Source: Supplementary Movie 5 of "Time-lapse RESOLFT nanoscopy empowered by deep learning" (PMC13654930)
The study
The authors use deep learning to restore noisy or sparsely sampled images from MoNaLISA, a parallelized RESOLFT super-resolution microscope, so that live cells can be filmed for longer or faster.

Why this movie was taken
It is an example of fast 3D imaging of mitochondria in live human U2OS cells. The cells express rsEGFP2-Omp25 (called OMP-rsEGFP2 in the supplement), a switchable fluorescent protein that labels the mitochondrial outer membrane. Only a quarter of the scan positions were recorded; a network given neighbouring time points restored the full images (Fast-MoNaLISA). The movie opens with a volume rendering of a large field inside a tick-marked box, black to orange to yellow-white (apparently signal intensity). It ends with a blue surface model of a zoomed-in region; the meaning of the blue is not stated. No clock or scale value is visible in the frames supplied. The paper gives volume rates of up to 0.5 Hz, or 1 Hz for a smaller field; the rate of this movie is not stated. Changes of view or zoom are display effects.

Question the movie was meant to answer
How do the labelled structures in a small region change in shape, position and relation to one another over time in 3D?

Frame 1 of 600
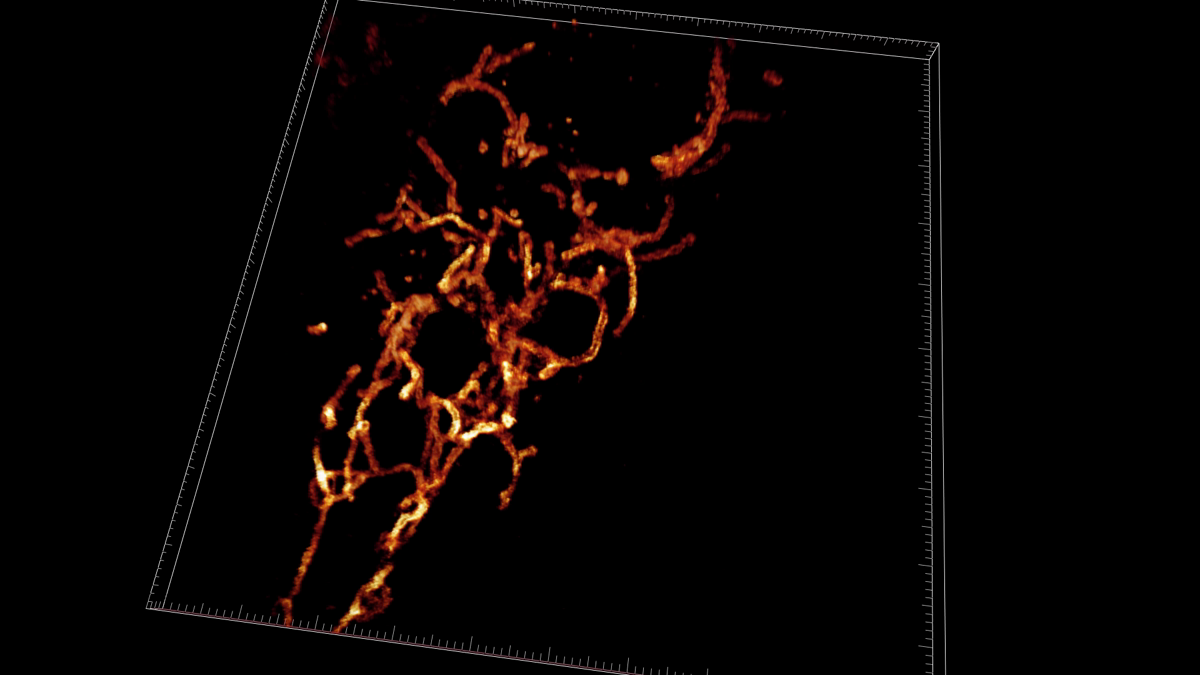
The U2OS cell holds its mitochondria as a mostly tubular, branched network, with separate rods and small bodies around it. rsEGFP2-Omp25 sits in the outer membrane, so the signal traces each organelle's envelope and not its matrix or cristae; some tubules accordingly show brighter edges and a dimmer core.

In mammalian cells generally, mitofusins join outer membranes and OPA1 joins inner membranes, while DRP1 constricts and cuts tubules, often where ER crosses them. Kinesin and dynein pull mitochondria along microtubules, and actin also moves or anchors them. This turnover mixes contents and distributes ATP supply and calcium buffering. Fast volumetric imaging asks how individual mitochondria bend, slide, touch and separate in depth, where a flat image could mistake overlap for a junction.

In this opening view, whose place in the recording is not given, tubules converge in a dense central mesh and curve around label-free spaces, perhaps occupied by other organelles. Long strands leave at one end, probably following microtubules into a narrowing part of the cell, while shorter tubules and puncta lie apart at the other. The puncta could be fission products, outer-membrane vesicles or tubules seen end-on. The many long tubules argue against wholesale fragmentation, but one time point cannot show the fusion–fission balance or prove that touching tubules are continuous.

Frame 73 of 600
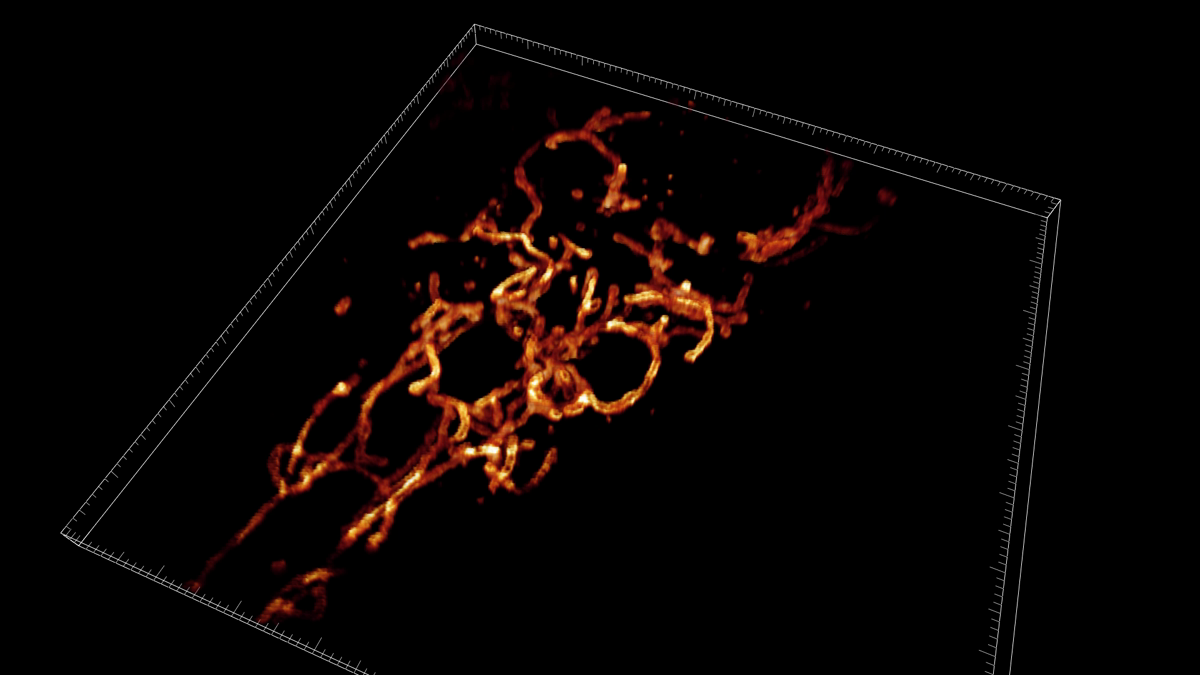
The mitochondrial network changes arrangement in one step, between the first frame and the next, and then keeps exactly one arrangement while the view turns. The curved mitochondrion at the far end is apart from a straighter tubule nearby in the first frame and forms one line with it down to the mesh in the second. Tubules beside the rounded label-free space go from a straighter cluster to a small looped knot, and strands, side branches and free tips shift across most of the cell. No intermediate stage is seen, so these are most likely two separate moments of the recording, and nothing here gives their order. The far mitochondria could have joined, by mitofusin-driven fusion or end-to-end docking, or they could have come apart; likewise the knot could have been pulled together or opened by motors.

The junction holds as the view turns, so chance overlap is less likely, although an outer-membrane label cannot show whether inner membranes or matrix are continuous. The large label-free spaces persist, so the overall layout is kept while many individual tubules differ. The later stillness is a single time point shown from several angles and does not mean the mitochondria have come to rest. Paired bright edges are now clearer along many tubules. Some puncta appear as tiny rings from several angles, favouring small hollow bodies, such as vesicles or mitochondrial fragments, over tubules seen end-on.

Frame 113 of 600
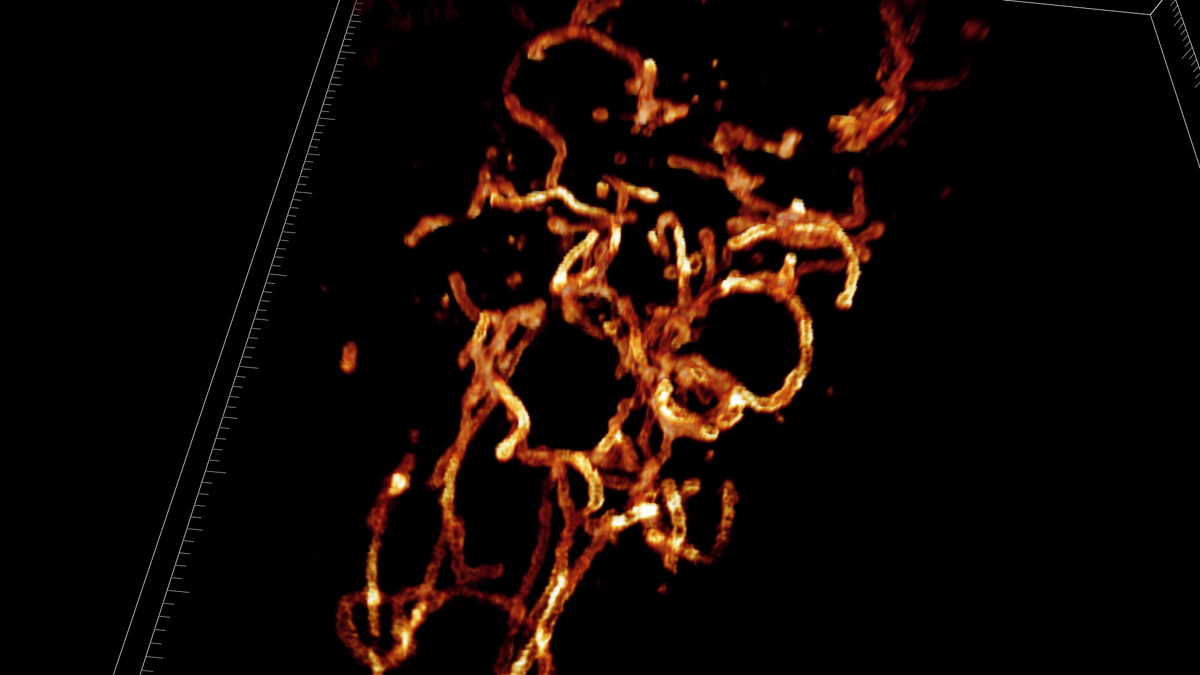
The mitochondria show no convincing movement, fusion or fission here. Even the fine hooks, free tips and puncta keep their mutual arrangement as the view turns and closes in, so this is most likely one held time point and says nothing about how mobile the organelles are.

The changing angle does clarify how they relate in depth. The knot beside the round label-free space opens into tubules curled around a dim centre, so it is not a solid clump. The far curved mitochondrion meets a tubule running across its path, which makes the junction noted earlier look more like a branch or side contact than simple end-to-end joining; fusion there remains unproven. Near it, one tubule doubles back as a hairpin, probably bent by motors or cytoskeletal obstacles.

Fine banding along several tubules could reflect voxel sampling, so I would not read it as DRP1 constriction.

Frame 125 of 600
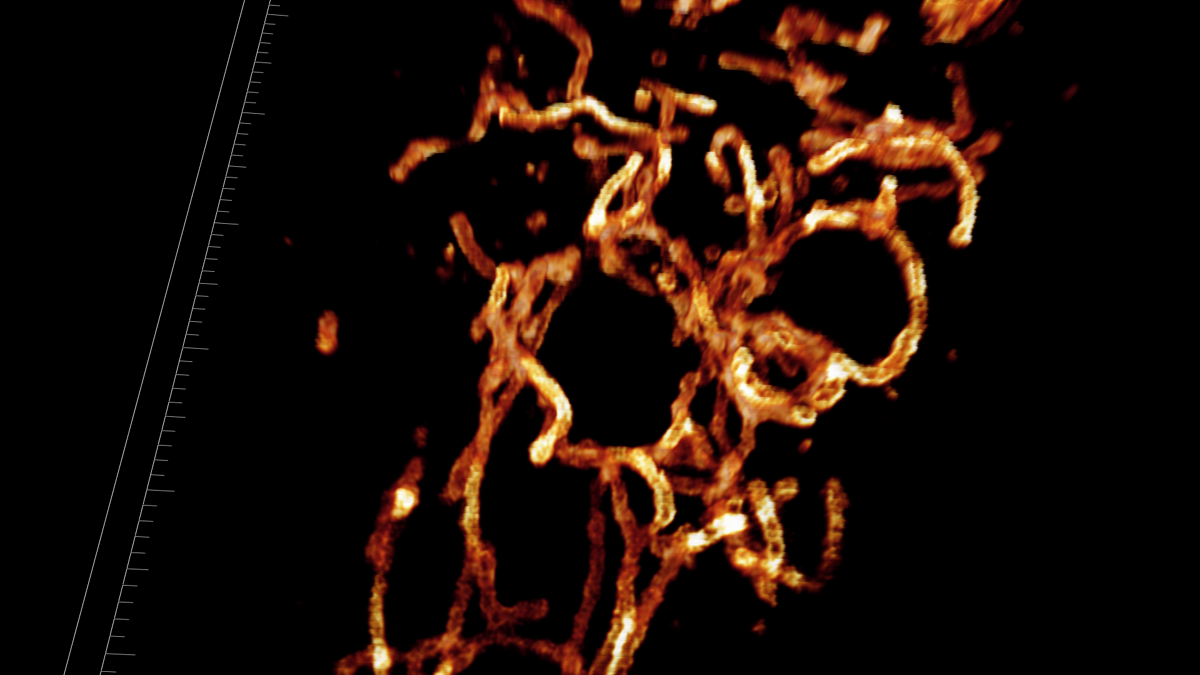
The mitochondria again hold one arrangement: tips, bends and neighbouring puncta keep their mutual positions as the view closes in, so this still looks like a single time point with no evidence of transport, fusion or fission.

The closer view does show more of the membrane architecture. The mitochondrion curving around the round label-free space carries a short stub on its outer side. This could be a side branch, a tubule end pressed against it, or a remnant of an earlier contact; in other cells, kinesin can pull such branches from a parent tubule. Tiny ring-shaped outlines sit against the stem of the hairpin tubule, fitting small hollow bodies bounded by outer membrane. Whether they are budding off, docking or merely adjacent cannot be told without movement. Nearby, a broad mitochondrial segment contains several parallel bright lines, more suggestive of tubules bundled side by side than of one swollen organelle.

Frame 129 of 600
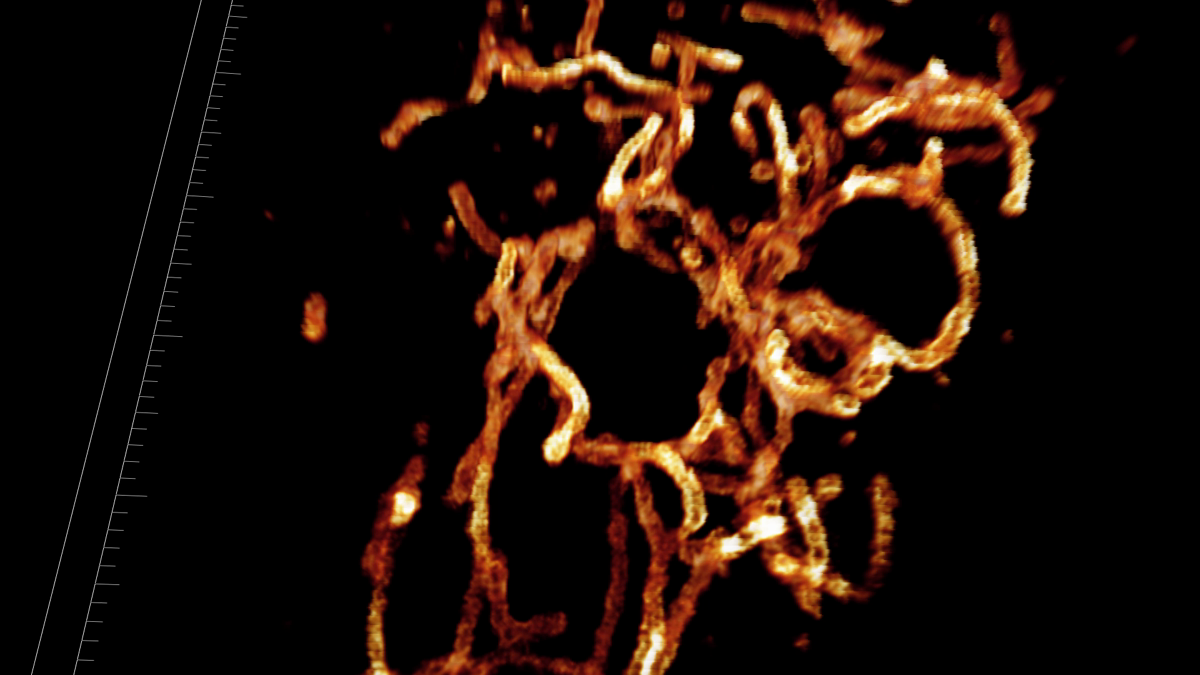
The mitochondria do not visibly change: the hairpin, the small hollow bodies beside it and the free tips all keep their mutual positions as the view closes in. This still fits one held time point, so it gives no evidence for or against transport, fusion or fission.

The closer view does refine one relationship. The mitochondrion around the round label-free space has a short, dim interruption in its outer-membrane signal on the outer curve, between two brighter stretches. The outline stays roughly as wide there, so this is more likely uneven rsEGFP2-Omp25 density, a change in depth or two ends abutting than a tight DRP1-type constriction. Its stub also lies close to a fainter tubule that runs toward the neighbouring curved mitochondrion. The two might be connected, but the fainter tubule could equally pass at another depth, so the stub cannot yet be called a bridge between mitochondria.

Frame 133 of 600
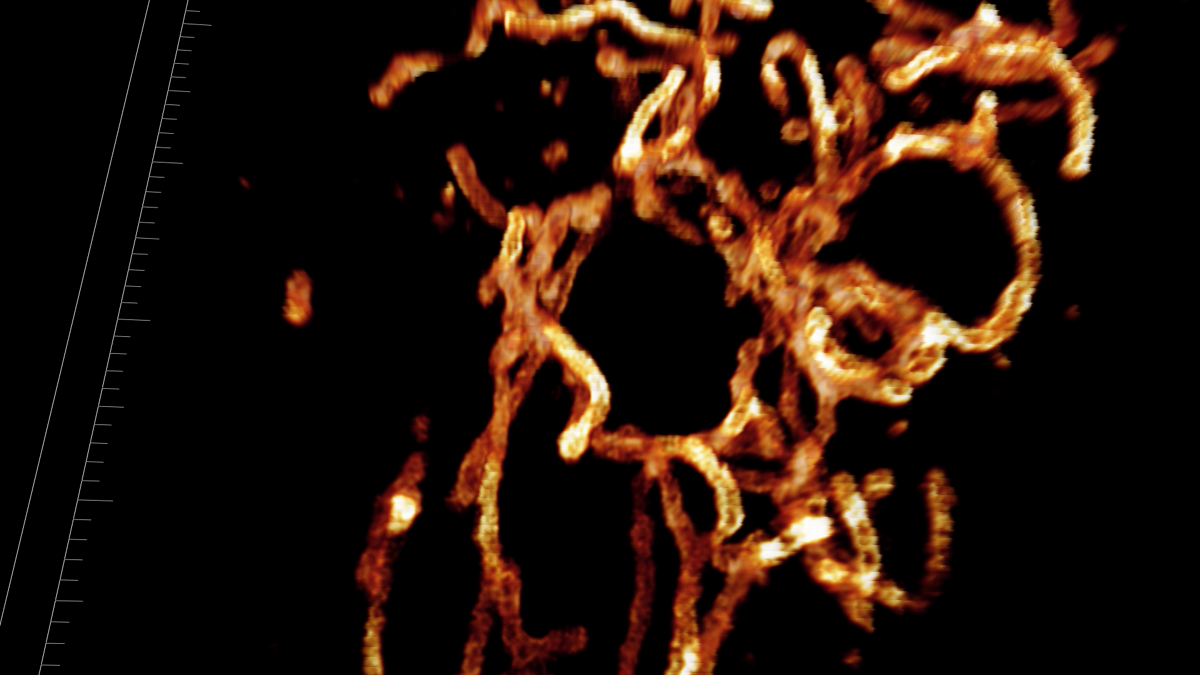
The mitochondria again keep one arrangement: the stub, the gap in outer-membrane signal, the hairpin and the nearby hollow bodies hold their relative positions as the view closes in. This adds nothing about transport, fusion or fission.

The closer view does sharpen the stub's relationship to its neighbour. Its bright, rounded tip projects past the fainter tubule, which meets the stub's flank, so any link would be a side contact and not a tip-to-tip bridge. A free-ended side branch passing another tubule at a different depth fits at least as well.

The lower limb of the curved mitochondrion keeps two bright edges around a dimmer core until it reaches the knot, as expected for a hollow outer-membrane envelope. At their meeting point the signal becomes bright and merged, probably from several membranes packed together. Continuity is possible, but so is tight apposition, and a small ring on the knot's outer edge could be a tubule end or a separate body.

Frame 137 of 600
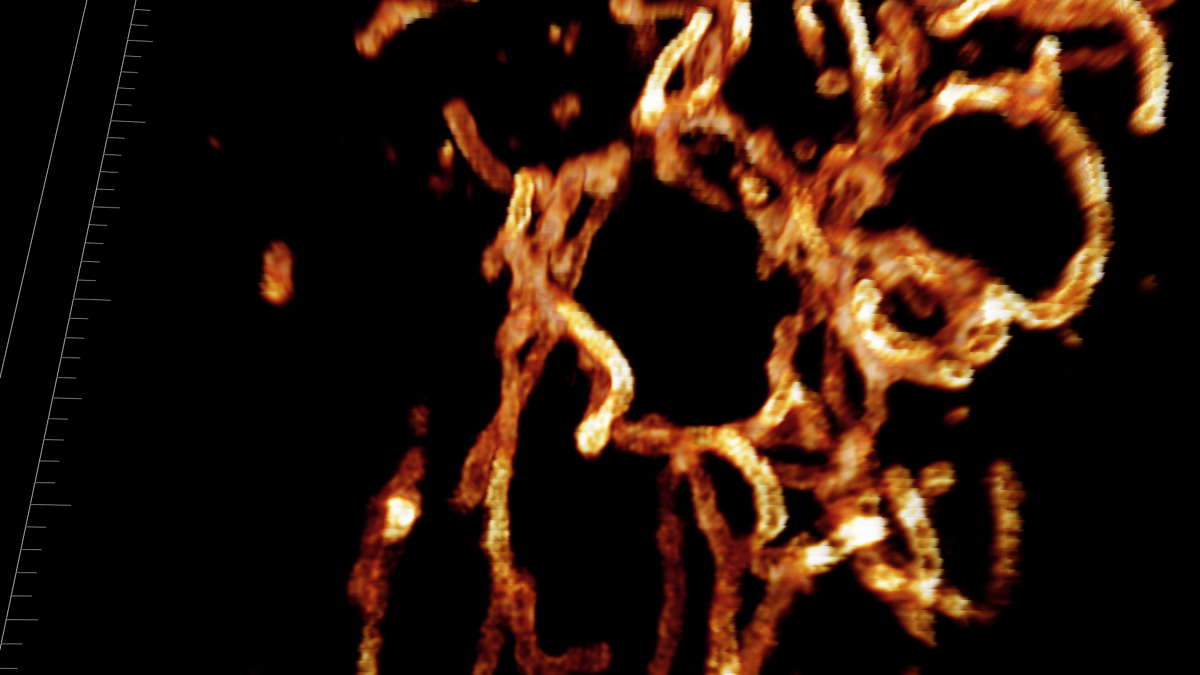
The mitochondria hold the same arrangement: the curved mitochondrion, its stub, the knot and the nearby puncta only enlarge together as the view closes in. This remains consistent with one held time point, so it cannot show whether the contacts are stable or whether any organelle is moving, fusing or dividing.

The knot's structure is a little clearer. One tubule in it forms a C with a rounded, apparently free tip facing the dim centre, so at least part of the knot is a curled tubule and not a closed mitochondrial ring. The small ring on the outer edge lies in line with this tubule's lower side, which slightly favours a tubule end turned toward the viewer over a separate vesicle, though a closely apposed body is still possible. Such curling probably reflects motor pulling or crowding by neighbouring structures, neither of which the outer-membrane label reveals.

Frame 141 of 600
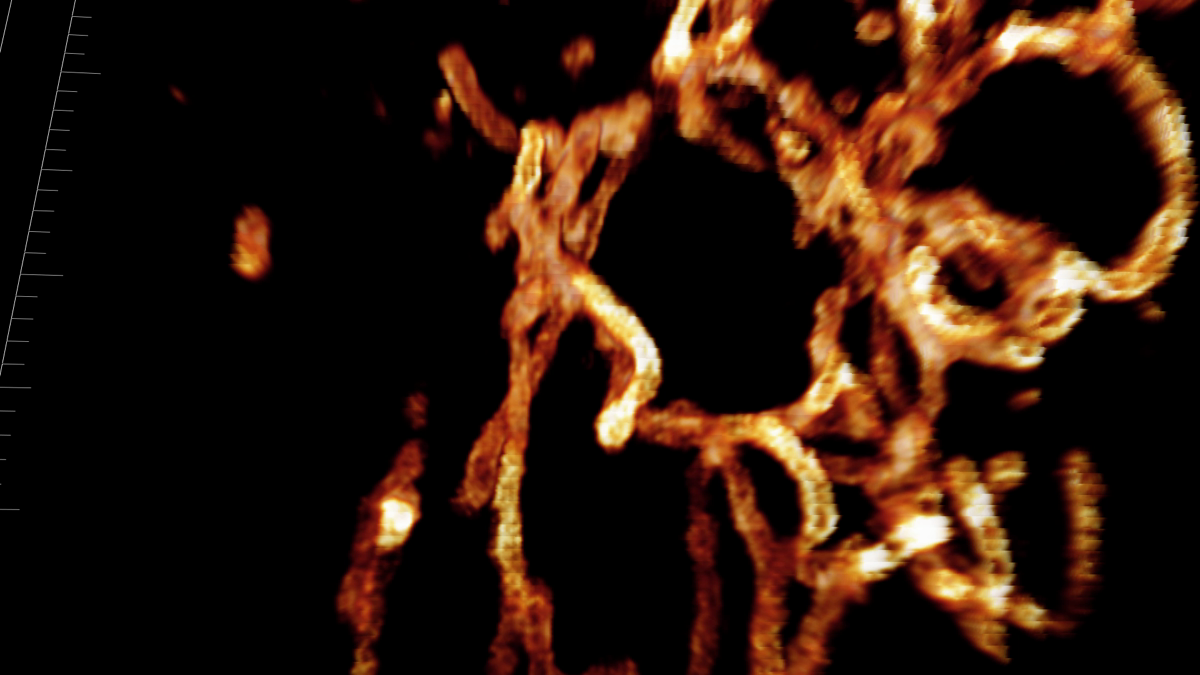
The mitochondria still hold one arrangement, with the knot, the free tips and the small bodies around them only enlarging together, so nothing here bears on transport, fusion or fission.

The larger view adjusts my reading of the knot. The small ring on its outer edge seems to cap a dimmer tubule running along the outside of the C-shaped one, and not the C itself. A tubule end turned toward the viewer remains the likelier reading, but the knot then probably contains at least two mitochondrial segments packed side by side. Between the C and the bright meeting point with the curved mitochondrion, an elongated outline encloses a dim core, as expected of a short outer-membrane-bounded segment seen obliquely.

Across the neighbouring large label-free space, a bent mitochondrion ends in a bright, rounded tip beside a much dimmer tubule. That abrupt step in rsEGFP2-Omp25 signal suits contact or crossing at different depths better than one continuous membrane, though it does not exclude a join.

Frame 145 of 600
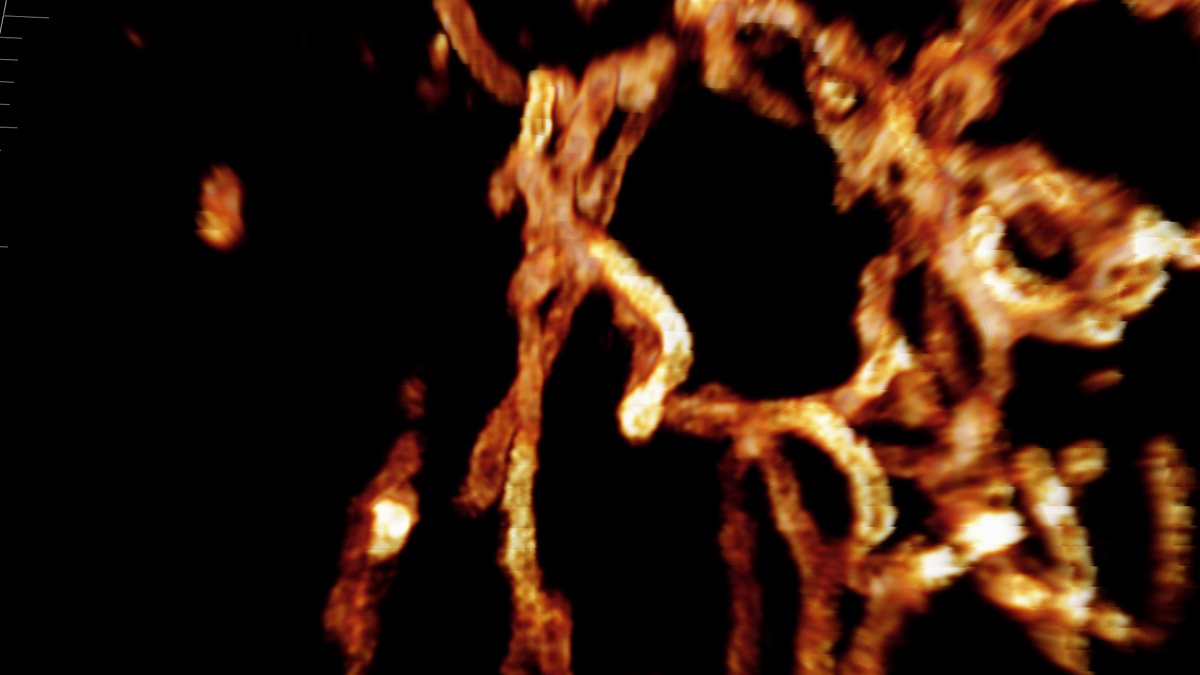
The mitochondria hold the same arrangement, with tips, contacts and small bodies only enlarging together, so this still looks like one time point and gives no evidence of transport, fusion or fission.

The closer view does clarify the dimmer tubule outside the C-shaped one. It comes from the dense mesh and appears to fork below the C: one limb runs to the ring-capped end, the other toward the bright cluster of mitochondria beyond. The outer-membrane signal passes through the fork without an obvious step or gap, unlike the abrupt change at the bent mitochondrion's tip, so a true three-way branch is plausible here. In other cells such branches arise by tip-to-side fusion or by motors pulling out a side tubule. Two tubules pressed together before diverging could look the same, and only seeing the limbs move together or apart would help separate these readings.

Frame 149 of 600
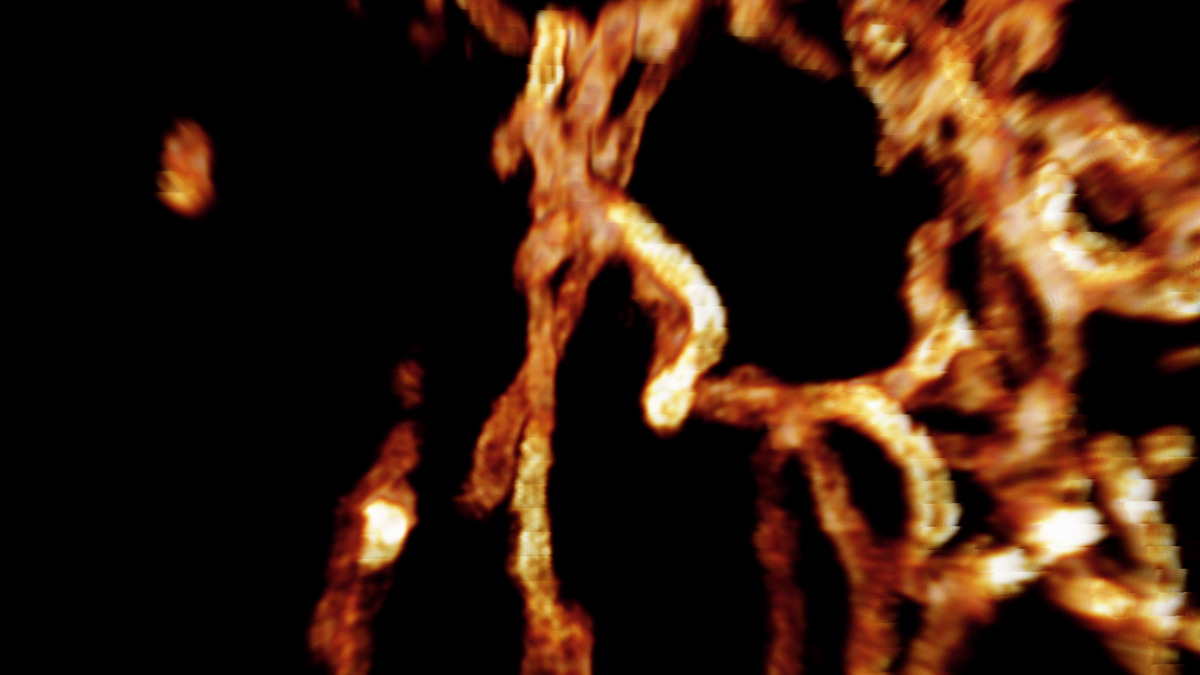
The mitochondria keep one arrangement: the bent mitochondrion, the fork below the C-shaped tubule and the isolated bodies only enlarge and spread outward together as the view closes in. This still looks like one held time point, with no evidence for or against transport, fusion or fission.

The closer view shows more of the dim tubule beside the bent mitochondrion's bright tip. It runs along the edge of the large label-free space to a meeting point where an arched mitochondrion and two fainter limbs diverge. Such a hub could be a branched mitochondrion, but the arch is much brighter than the limbs, so tubules stacked at different depths remain possible. Across the space, a lone, dim mitochondrion carries a compact, very bright patch. Locally dense rsEGFP2-Omp25, folded outer membrane or a small overlying body could each explain it; brightness alone does not indicate a fission site.

